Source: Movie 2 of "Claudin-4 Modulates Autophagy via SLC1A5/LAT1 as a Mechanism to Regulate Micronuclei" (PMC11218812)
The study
The authors raise or lower the level of claudin-4, a tight junction protein, in human ovarian tumour cell lines, and examine micronuclei (small DNA-containing bodies separate from the main nucleus), autophagy and amino acid transporters.

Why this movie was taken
It belongs to a set of four movies of live-cell confocal imaging (1 Hoechst, 2 GFP, 3 mCherry, 4 merge). According to the text, the cells are OVCAR8 overexpressing claudin-4 and carrying the tandem reporter GFP-mCherry-LC3, with DNA stained by Hoechst. LC3 marks autophagosomes; GFP is quenched in acidic compartments after fusion with lysosomes, while mCherry is not. This file is a single panel showing only GFP (green), so DNA and mCherry cannot be seen here. It is probably the small region around a micronucleus used for the paper's kymographs, but the file does not say so. 30 frames; frame interval and scale are not stated.

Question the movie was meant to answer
How is the GFP-LC3 signal distributed in this region, and does it change or move over time, for comparison with the DNA and mCherry channels?

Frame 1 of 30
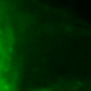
These ovarian tumour cells carry LC3 fused to both GFP and mCherry, so the reporter follows autophagy. In general, LC3 is mostly diffuse in cytosol and nucleus until it is coupled to lipid on a forming autophagosome, where it concentrates into a dot. Once a lysosome fuses with the autophagosome, acid quenches GFP while mCherry persists. A GFP dot is therefore probably an autophagosome not yet acidified, although small protein aggregates can look similar. The experiment asks whether this machinery gathers at DNA outside the main nucleus in claudin-4-overexpressing cells.

At the start, GFP-LC3 is mostly in the diffuse pool. A strongly expressing region, probably a neighbouring cell, forms a broad band with a few compact spots that are candidate autophagosomes. Beyond it lies a cell with little reporter. Hoechst of the same field shows that its dim interior is mostly the main nucleus, which holds even less GFP-LC3 than the cytoplasm beside it; in HeLa and COS-7 cells the nucleus is instead enriched (PMC2843706). Next to the nucleus Hoechst also marks a faint round DNA body about 5 µm across, a probable micronucleus, and mCherry-LC3 is already concentrated there. GFP shows no matching dot or ring, so the LC3 at this DNA is probably in an acidified compartment from the first frame.

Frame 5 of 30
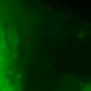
The contents of both cells shift together while the reporter-poor cell's outer margin stays nearly in place. The LC3-rich band advances about 1.5 µm, and Hoechst shows the near end of the main nucleus and the micronucleus candidate moving the same way by almost 3 µm. Whole-field drift alone does not explain a still margin, so the cells are probably creeping and carrying their organelles, though a focus change could add to this. Two dots near the band's edge shift with it, which suggests passive carriage rather than transport along microtubules. A darker cleft opens within the band, perhaps a fold, a cell border or an organelle excluding the reporter.

Lower on that edge, a dot becomes distinct by frame 4 and persists. This could be LC3 collecting on a new autophagosome, or an existing one coming into focus. In the thin strip of cytoplasm above the nucleus, a weak spot moves in the same direction as the nucleus and by a similar distance up to frame 4, so it too may simply be carried; by frame 5 it is brighter and elongated at the nuclear edge. At the micronucleus candidate GFP still forms no ring, while its mCherry-LC3 remains strong, as expected if that LC3 is acidified.

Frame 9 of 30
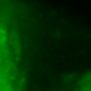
LC3-bearing structures come and go around the reporter-poor nucleus without a clear transport step. The elongated spot at the nuclear edge is replaced by two small dots at frame 7, gone by frame 8, when a broad faint spot stands out farther along the edge. This is probably not the same vesicle having moved: a weak glow is already there at frame 7 beside the two dots, and Hoechst shows a faint DNA-positive speck close by since earlier frames. The two dots more likely left focus, moved on or were quenched.

A second LC3-rich region expands into view opposite the band. It carries a bright dot for two frames, then looks more diffuse. Hoechst shows almost no DNA in most of it, so what enters is cytoplasm, probably of a neighbouring cell, and the nucleus next to it begins to flatten on that side. The dot at the tip of the band's lobe persists and drifts with it, consistent with passive carriage. Deeper in the band, two compact accumulations are distinct by the last frame, perhaps clustered autophagosomes.

At the micronucleus candidate a local GFP shadow emerges, about a fifth below its surroundings by frames 8–9, while mCherry-LC3 stays bright. Reporter excluded by the DNA body or GFP quenched by acid could both contribute.

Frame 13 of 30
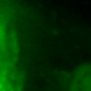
A rounded LC3-rich body is pushing into view against the main nucleus, whose facing edge recedes and turns concave. The body's edge rises in every frame, more than the small common shift of the band and the nuclear-edge spot can explain. Hoechst shows it is a cell rather than a nucleus: most of it lacks DNA, and only a faintly stained curved rim of DNA enters from its far side. By frames 12–13 it encloses a dark patch next to that rim, perhaps a vacuole or a part of the faint nucleus that holds little LC3. Dots in the fainter fringe ahead of it rearrange from frame to frame and end as an arc, perhaps mobile autophagosomes or a folding cell margin.

The band stops advancing and retreats slightly after frame 11. Its two compact accumulations lose definition, while a brighter one appears deeper in the band.

The nuclear-edge spot persists and sharpens without clear directed transport. The micronucleus candidate is now a distinct GFP shadow, about 30% dimmer than the cytoplasm around it by frame 13, and filled with bright mCherry-LC3. LC3 is therefore concentrated at this DNA although GFP forms no ring, which favours an acidified compartment over absence of autophagy machinery.

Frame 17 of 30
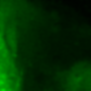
Small LC3-bearing structures pass through the cytoplasm between the band and the main nucleus. Two GFP dots are present at frame 14, one lies nearer the upper end of the band's lobe at frame 15, and a faint one is lower, near the band, at frame 17. mCherry dots occupy the same corridor in these frames and outlast clear GFP, ending close to the micronucleus candidate. They are probably mobile autophagosomes of mixed acidity, but the jumps are too large to link them as one vesicle. The candidate itself keeps strong mCherry-LC3 within its GFP shadow, so vesicles of the same pathway move near an already acidified LC3 store; whether they fuse with it cannot be seen.

The LC3-rich band draws back slightly while its cleft narrows into a sharp oblique gap, suggesting a fold or a border between two cell regions. The dot at its lobe tip shifts much as the fading nuclear-edge spot does, so active transport need not be invoked. Deeper in the band, several bright accumulations separate, perhaps clustered autophagosomes.

The rounded body widens and loses its smooth outline by frame 17, with a bright streak beside its dark patch. Hoechst remains absent from most of it and faint at its far side, fitting a cell with vesicle-containing cytoplasm.

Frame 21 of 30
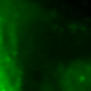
LC3 is now concentrating into a discrete structure within the rounded body. The streak beside its dark patch becomes a compact dot by frame 19 and stays bright through frame 21, shifting only slightly. A weaker mCherry dot sits with it at frames 20–21, so this is probably one autophagosome or a tight cluster that has kept its GFP because it is not strongly acidified; an aggregate could look the same. The body regains a smooth outline in frames 18–19 before becoming mottled. Hoechst shows a faint, patchy nucleus spreading into its far half, near the dot, while the near half stays DNA-free, so this is a cell with its own nucleus.

A small dot beside this body lasts only two frames, fitting a vesicle crossing the focal plane. In the strip of cytoplasm above the main nucleus, a dot at frame 20 becomes a loose row of spots at frame 21, faster than I would expect for new autophagosomes, so arrival or refocusing is likelier; mCherry spots in the same strip suggest some are acidified.

The band's cleft widens again, suggesting reversible folding, while its lobe-tip dot persists and a deeper accumulation sharpens. The micronucleus candidate remains a GFP shadow full of mCherry-LC3, the opposite of the GFP-bright dot in the neighbour.

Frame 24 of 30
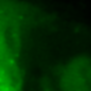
The nucleus of the rounded neighbour changes, and its cytoplasmic LC3 makes room for it. Hoechst in that cell brightens from a faint mottle into a compact mass that draws toward the far side by frame 24, and GFP-LC3 is weakest where this DNA is strongest. The dark patch reappearing in the body is thus reporter kept out of DNA, while the smooth remainder is DNA-free cytoplasm. Chromosomes condensing in a cell rounding for division would look like this; a dying nucleus, or one moving through the focal plane, could too. The main nucleus stays flattened and concave against the body, as if pressed by it. The body's LC3 dot dims and shifts at frame 22 and is no longer distinct at frames 23–24, from defocus or quenching.

The thick band resumes its outward advance. Its lobe-tip dot travels with it while dimming, but the deeper accumulation moves somewhat farther, nearing the edge and brightening by frame 24, so some transport of its own is possible. The cleft rounds into an enclosed dark pocket, more like a vacuole or excluded organelle than a simple fold.

The row of spots above the main nucleus disperses within a frame or two, fitting mobile or refocused vesicles. The micronucleus candidate stays GFP-dark and mCherry-bright.

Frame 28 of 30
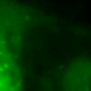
One LC3-bearing structure appears to approach the thick band through the upper cytoplasm. A dot is seen farther out at frame 25 and a brighter one much closer at frame 26; a faint patch remains near the first position, so this link is insecure. From frame 26 the dot takes shorter steps, about 2 then 1 µm, while the cell margin stays almost still. Microtubule transport is possible, but the path leads away from the main nucleus, so it cannot be called dynein-driven delivery to a perinuclear lysosome pool. It is not the earlier lobe-tip dot, which fades.

The accumulation near the band's edge dims and may shift inward. A bright streak reaches toward it at frame 26, and two compact dots lie deeper by frame 28, perhaps clustering or rearranging autophagosomes; retained GFP suggests they are not strongly acidified.

In the rounded cell a GFP dot is visible again at frames 25–27, at the edge of the retreating DNA. If it is the earlier dot, that one was out of focus rather than quenched. The dark patch leaves view as the DNA mass moves off, the body retreats slightly, and a weak dot appears beside it by frame 28. The micronucleus candidate still shows mCherry-LC3 in a GFP shadow nearly 40% below its surroundings at frames 25–26.

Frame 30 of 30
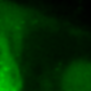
The autophagosome candidate in the upper cytoplasm edges nearer the thick band, though its identity is soon lost. The dot lies closer to the band at frame 29 with a fainter companion; by frame 30 there are three weaker spots, so I can no longer say which is the original. Such a rapid increase fits vesicles separating or entering focus better than new autophagosome formation.

Within the band, the compact accumulations shift slightly and soften but retain GFP, while a dark pocket beside them sharpens, perhaps a vacuole or other organelle excluding LC3. The rounded body becomes smooth and even just as Hoechst leaves it altogether, so this is evenly spread LC3 in DNA-free cytoplasm, not a nucleus. Two faint dots lie just outside it.

Over the whole movie GFP-LC3 remains mostly diffuse, with mobile, short-lived dots and no ring at the micronucleus candidate. That body instead darkens relative to its surroundings in GFP while mCherry-LC3 stays concentrated on it from first frame to last. This combination fits LC3 in an acidified compartment on or around extranuclear DNA. It does not show the capture itself, which would have happened before filming, nor that the DNA is being degraded: its Hoechst signal persists.

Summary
LC3 is mostly diffuse until lipid coupling concentrates it on autophagosomes; lysosomal acid then quenches GFP but spares mCherry. GFP dots are therefore probably non-acidified autophagosomes, although aggregates can look similar. Times are frame numbers because the interval is unstated; the matching merge carries a 5 µm scale bar.

Throughout, GFP-LC3 stays mostly diffuse: strong in a thick band, probably a neighbouring cell, and weak in the cell between. Hoechst shows that this cell's dim interior is its main nucleus with a DNA body about 5 µm wide beside it, a probable micronucleus. That body never gathers a GFP ring; it is a growing GFP shadow, roughly level with its surroundings at frame 1 and 30–40% dimmer at 22–26, with mCherry-LC3 concentrated on it in every frame. The band advances by frame 9, draws back slightly by 17 and moves outward again by 24. Opposite, a rounded cell enters by frame 9 and presses against the main nucleus, which becomes concave. A GFP dot in it is bright at 19–21, lost at 23–24 and perhaps seen again at 25–27. Its DNA compacts and leaves view by 30. Small dots elsewhere come and go.

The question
The movie answers the question once paired with its companion channels. GFP-LC3 is unevenly distributed: strong in the band, substantial in the rounded cell (9–30), weak in the reporter-poor cell and weakest over its nucleus. It changes, as the large regions shift (1, 9, 17, 24, 30) and dots appear, move or vanish (14–17, 19–23, 25–30). At the micronucleus candidate it does not accumulate. Because mCherry-LC3 does, the two channels together fit LC3 in an acidified compartment at this DNA from the start. GFP alone would have missed it. The movie does not show the LC3 arriving or the DNA being degraded, and one optical plane cannot tell whether the compartment encloses the DNA. No control cell is shown, so the role of claudin-4 cannot be judged here.

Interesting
First, the micronucleus candidate is GFP-dark and mCherry-bright. The shadow is no darker than the main nucleus, so DNA excluding soluble LC3 may cause it as well as acid quenching. Confidence is high for the overlap of DNA and mCherry, moderate for acidification. Bafilomycin should restore GFP if acid is the cause; a lysosomal membrane marker, z-stacks or correlative electron microscopy would show whether the DNA is enclosed. LC3 spots on micronuclei are reported in renal carcinoma cells (PMC5596573).

Second, the rounded neighbour's DNA brightens and compacts at 22–26 while LC3 stays even in its cytoplasm, and the next nucleus is indented. Cells entering division round up and can push on their surroundings (PMC7423972), so this may be mitosis; cell death or a moving focal plane could look alike. Confidence is moderate for pressure on the nucleus, low for division. A histone marker in a wider field would decide.

Third, the band contains dark pockets beside bright LC3 accumulations (24, 30). These could be vacuoles or organelles excluding LC3, near clustered autophagosomes. Confidence is high for local reporter depletion, low for identity; a fold or cell border could explain the long cleft. Membrane, lysosome and mitochondrial dyes would distinguish these.

